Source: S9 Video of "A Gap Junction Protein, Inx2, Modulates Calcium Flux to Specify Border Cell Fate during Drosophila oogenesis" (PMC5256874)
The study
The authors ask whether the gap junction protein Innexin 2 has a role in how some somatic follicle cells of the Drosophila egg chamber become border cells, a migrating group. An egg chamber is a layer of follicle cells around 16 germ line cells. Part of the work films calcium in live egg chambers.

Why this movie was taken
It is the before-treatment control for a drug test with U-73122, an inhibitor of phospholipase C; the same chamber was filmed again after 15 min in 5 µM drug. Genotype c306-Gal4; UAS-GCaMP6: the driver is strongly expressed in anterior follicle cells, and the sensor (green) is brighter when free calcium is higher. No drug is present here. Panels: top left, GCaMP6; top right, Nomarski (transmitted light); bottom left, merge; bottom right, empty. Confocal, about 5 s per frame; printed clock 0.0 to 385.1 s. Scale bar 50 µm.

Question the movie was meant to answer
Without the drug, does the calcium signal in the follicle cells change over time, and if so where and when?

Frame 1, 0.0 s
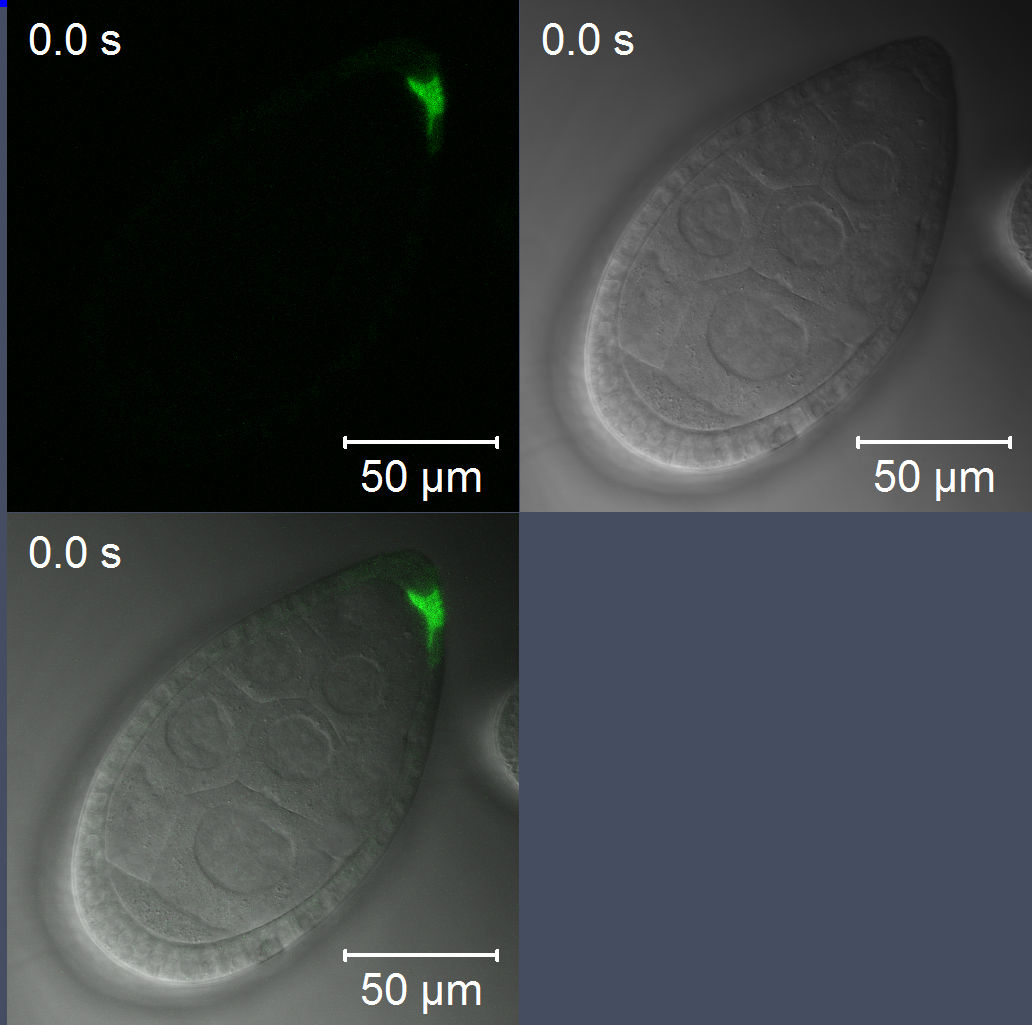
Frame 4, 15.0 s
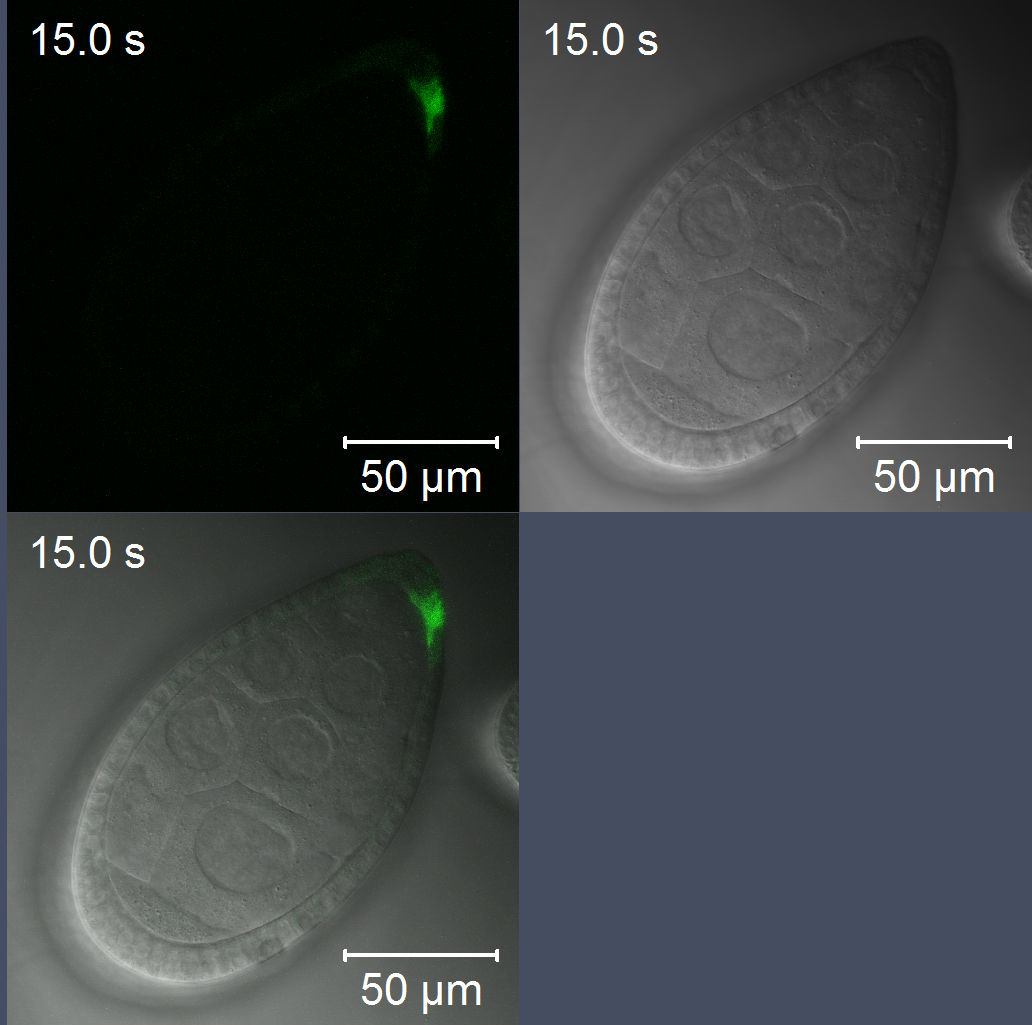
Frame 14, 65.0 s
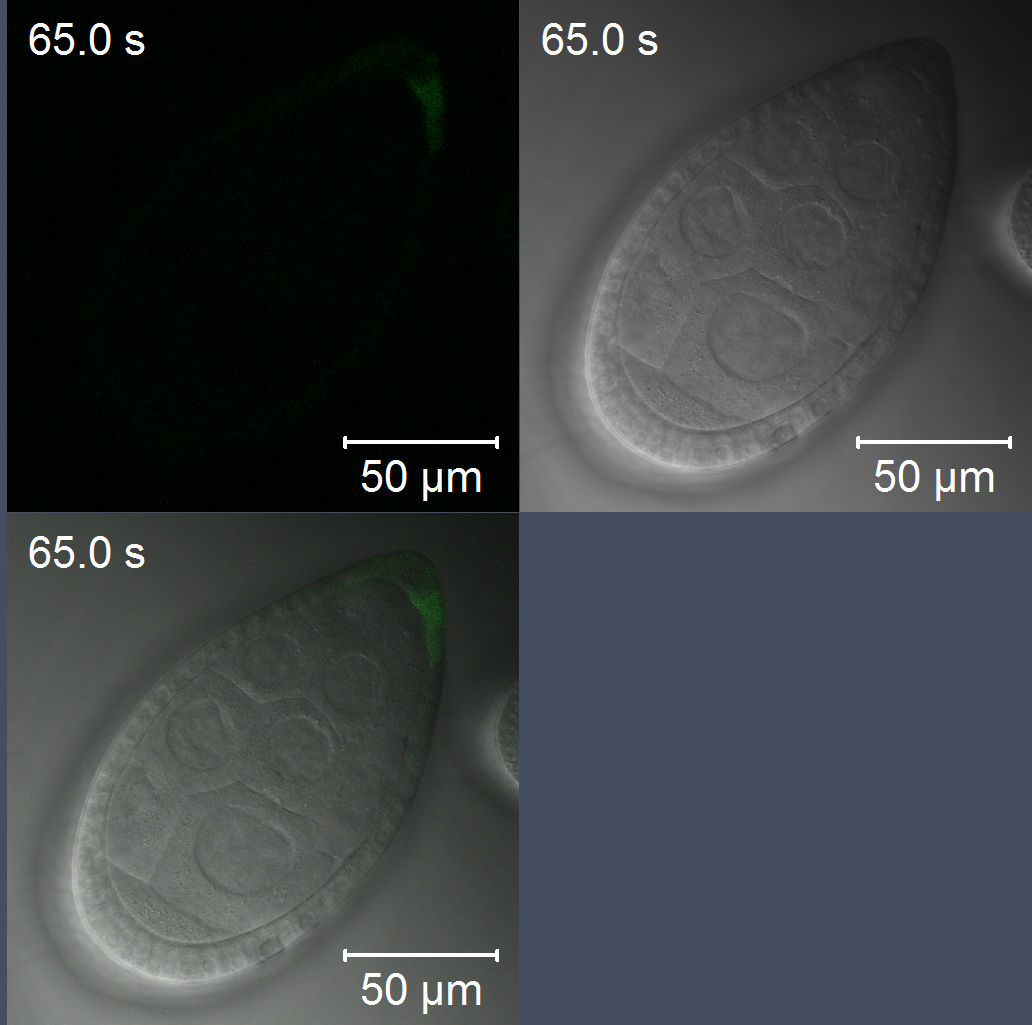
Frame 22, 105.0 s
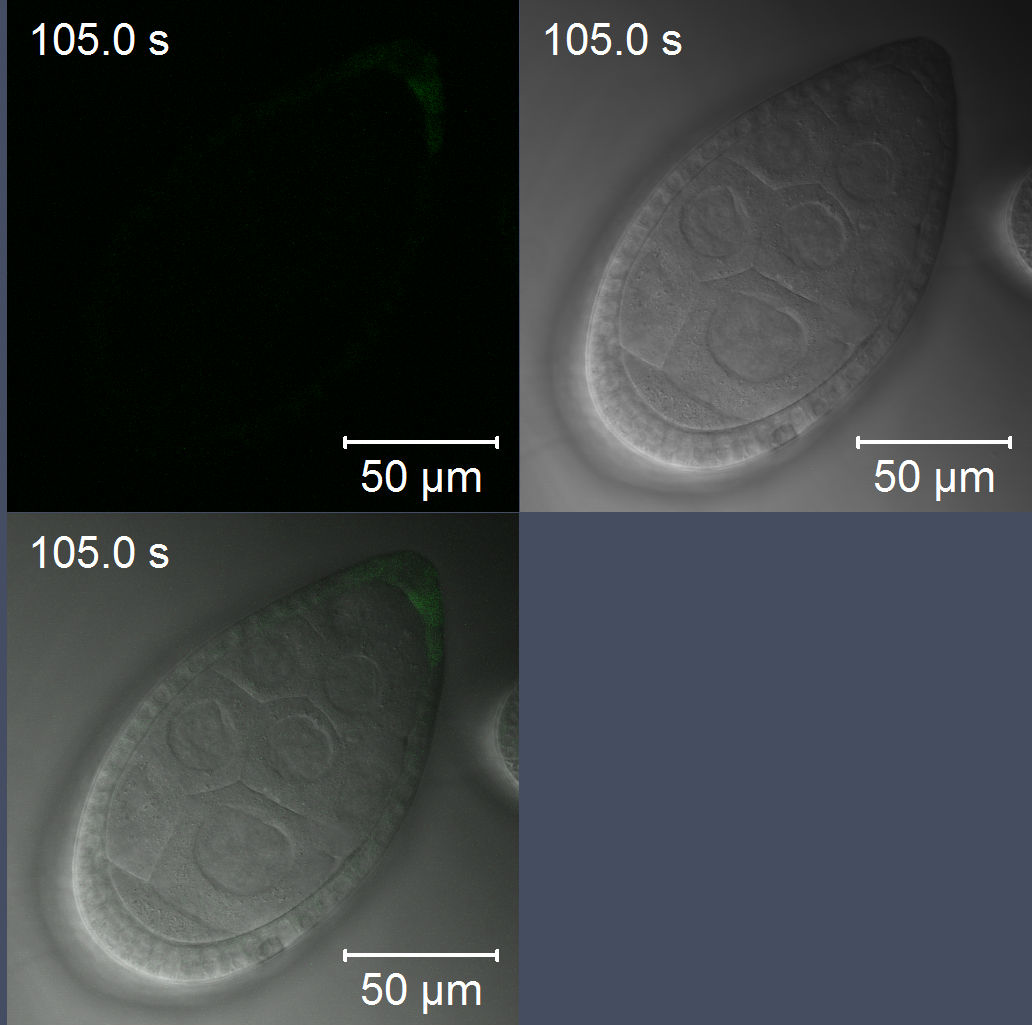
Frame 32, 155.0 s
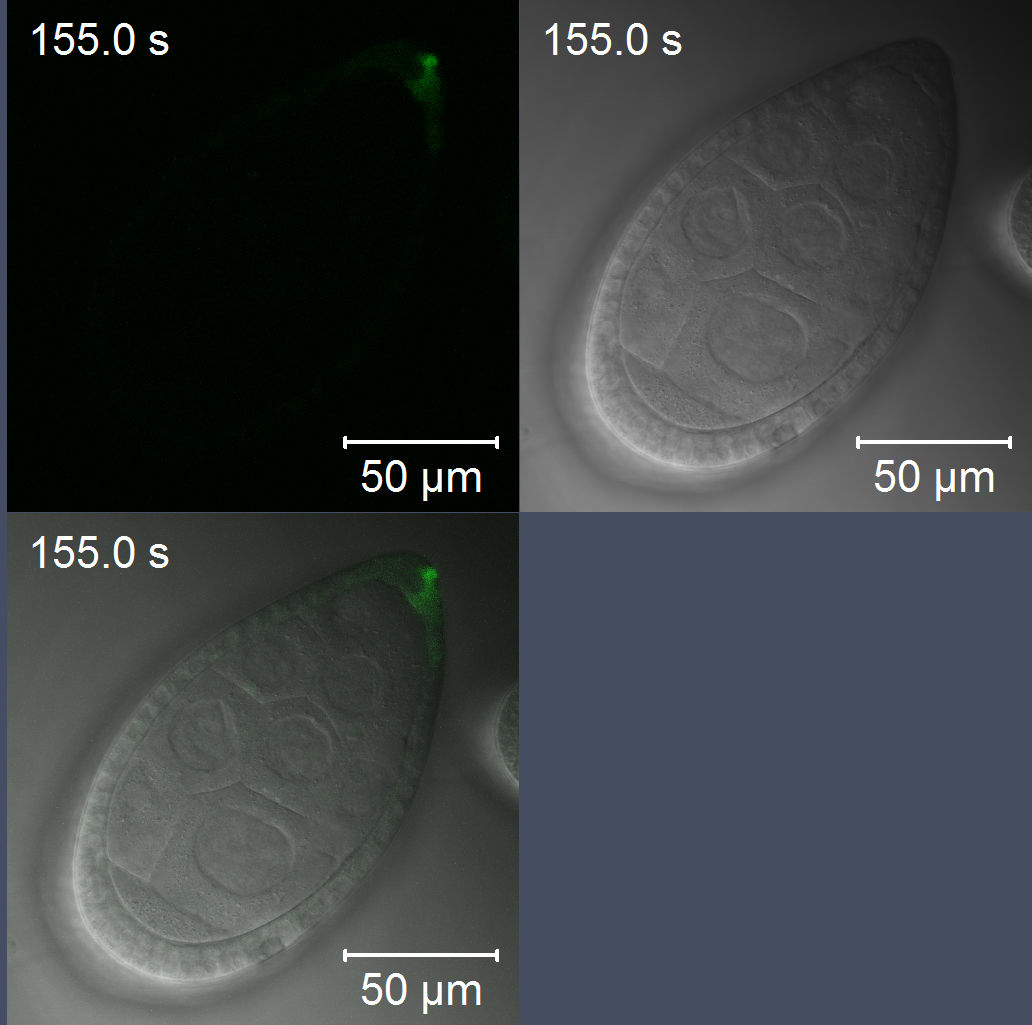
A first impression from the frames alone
All calcium episodes fall in the first half of the recording, and the last three minutes or more are silent. Seen: the flank is high from the start to about 60 s, the shoulder spikes at 75 s and the tip flares at 145 and 175 s; no release follows up to 385.1 s. Inference: activity may decline after dissection, mounting or the start of laser exposure, or this may be chance clustering of rare events. It matters because the drug recording was made later in the same chamber, so a spontaneous decline would look like phospholipase C inhibition. Four events in one chamber cannot separate these readings.

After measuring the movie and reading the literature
Early calcium bursts, then a mostly quiet spell
In this one untreated fly egg chamber all the bright calcium bursts come in the first three minutes and the rest is nearly silent; with only three or four countable bursts this could be chance, but the active area is also larger early than late in all five films checked that lack the test drug, so a mild run-down is not excluded.

First, what cannot be tested: whether light, mounting or chance causes the quiet. No file varies laser dose or waiting time, and no movie films an untreated chamber twice.

What is seen. In this one chamber, a cell or small group on the flank of the anterior tip is already high in calcium when recording begins and switches off at about 60 s. A shoulder cell spikes at 75 s; a tip patch fires at 145-155 s and again at 175 s. So 4 of 4 bright episodes, at three sites, lie in the first half. The first reader missed a faint rise of about 65% in more posterior cells, starting at 180 s and fading by about 225 s. Active area then falls to almost nothing. The detector finds a tenth-size copy of the shoulder spike 12 of 12 times but misses a twentieth-size copy; tiny late rises at 350 and 370 s are within its noise. Bleaching, drift and background do not explain the quiet.

What it may mean. If onsets were random, having them all this early has a probability of 0.05 to 0.14, for a pattern chosen afterwards. In 3 of 4 other movies without U-73122 there are late events; the 1-octanol control makes its largest in the final minute. Against chance, active area is lower in the second half in 5 of 5 movies, p = 0.06, and 11 of 17 onsets in the four others are early, p = 0.076. Genotypes and drugs differ among these, and recordings may have started on active cells, though only 3 of 5 start among their brightest frames. I put sporadic activity with early clustering at about 50% and a true decline at about 35%.

What it does to the drug test. The authors state a DMSO control, and S5 Fig A,B shows one strip with a bright event after DMSO. That shows activity can persist or restart after the second filming; it has no counts or n, and does not exclude a decline within each recording. S5C matches the opening 20 s of S9, its brightest stretch. By inference, a strip from the last 150 s would also lack flux. The drug movie has no follicle-cell event in 385 s, with the same tested sensitivity, but in a different plane. This pair alone is weak evidence for inhibition; the paper's conclusion is not refuted.

Nearest print. Sporadic follicle-cell flux is known (PMC5256874, PMC8330916). Only the time course is new, and its cause is open. Event counts over time in vehicle-only chambers, varying light and waiting time, would decide.

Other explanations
1. Real decline within a recording, after mounting or start of scanning: about 35%, raised after a check. For: 5 of 5 movies have less active area in the second half; pooled onsets lean early; mechanical stress triggers IP3-receptor/Inx2 waves in wing discs (PMC4980486). Against: S5's final third (1618 px) nearly equals its first (1806); late events in 3 of 4 movies; the post-DMSO strip is active, though a medium change could restart activity, so that strip does not exclude a decline within each recording. Light and mounting as causes: untested.
2. Activity continued outside this optical plane: about 10%. Untestable in a single plane.
3. Bleaching, drift, focus or display change in S9: under 5%; checks speak against. The transmitted image of first and last S9 frames correlates only 0.79, so a small change of plane or tissue cannot be excluded.

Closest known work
Nearest: PMC5256874 (source, opened in passages): same movie, sporadic flux, DMSO control. Left as new: only the time course of S9 (silence from about 225 s, the faint 180 s patch) and the early-heavy activity in 5 of 5 movies; neither was found stated there.
PMC8330916 (opened in passages): same lab, same driver and sensor, sporadic calcium flux in nurse and follicle cells, at least 10 min filming in one assay; intensity and persistence measured; no decline over a recording in the passages read.
PMC4980486 (opened in passages): wing disc, waves via IP3 receptor and Inx2, induced by mechanical stress, long recurrence times (13.9 min in one measured set); other tissue.
PMC9450890 and PMC12665145: not opened, abstracts only; ex vivo fly gut oscillations and sporadic lymph gland events.

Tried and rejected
Withdrawn from my first draft: 'all five movies start with a bright cell' (true for 3 of 5), and 'no consistent run-down' (active area falls in 5 of 5). Bleaching, drift, repeated frames and background shift as causes in S9. Late positives at 350 and 370 s, no larger than negative excursions. Clock and scale-bar text hits. S10 hit at 370 s is a lower-left edge object. Whole-image green excess on S10 and the top-pixel comparison in a check are dominated by grey panels or text. Direct S9/S10 baseline comparison not used: background 4.0 vs 2.0-2.4 and transmitted-image correlation 0.34 across movies vs 0.79 within S9.

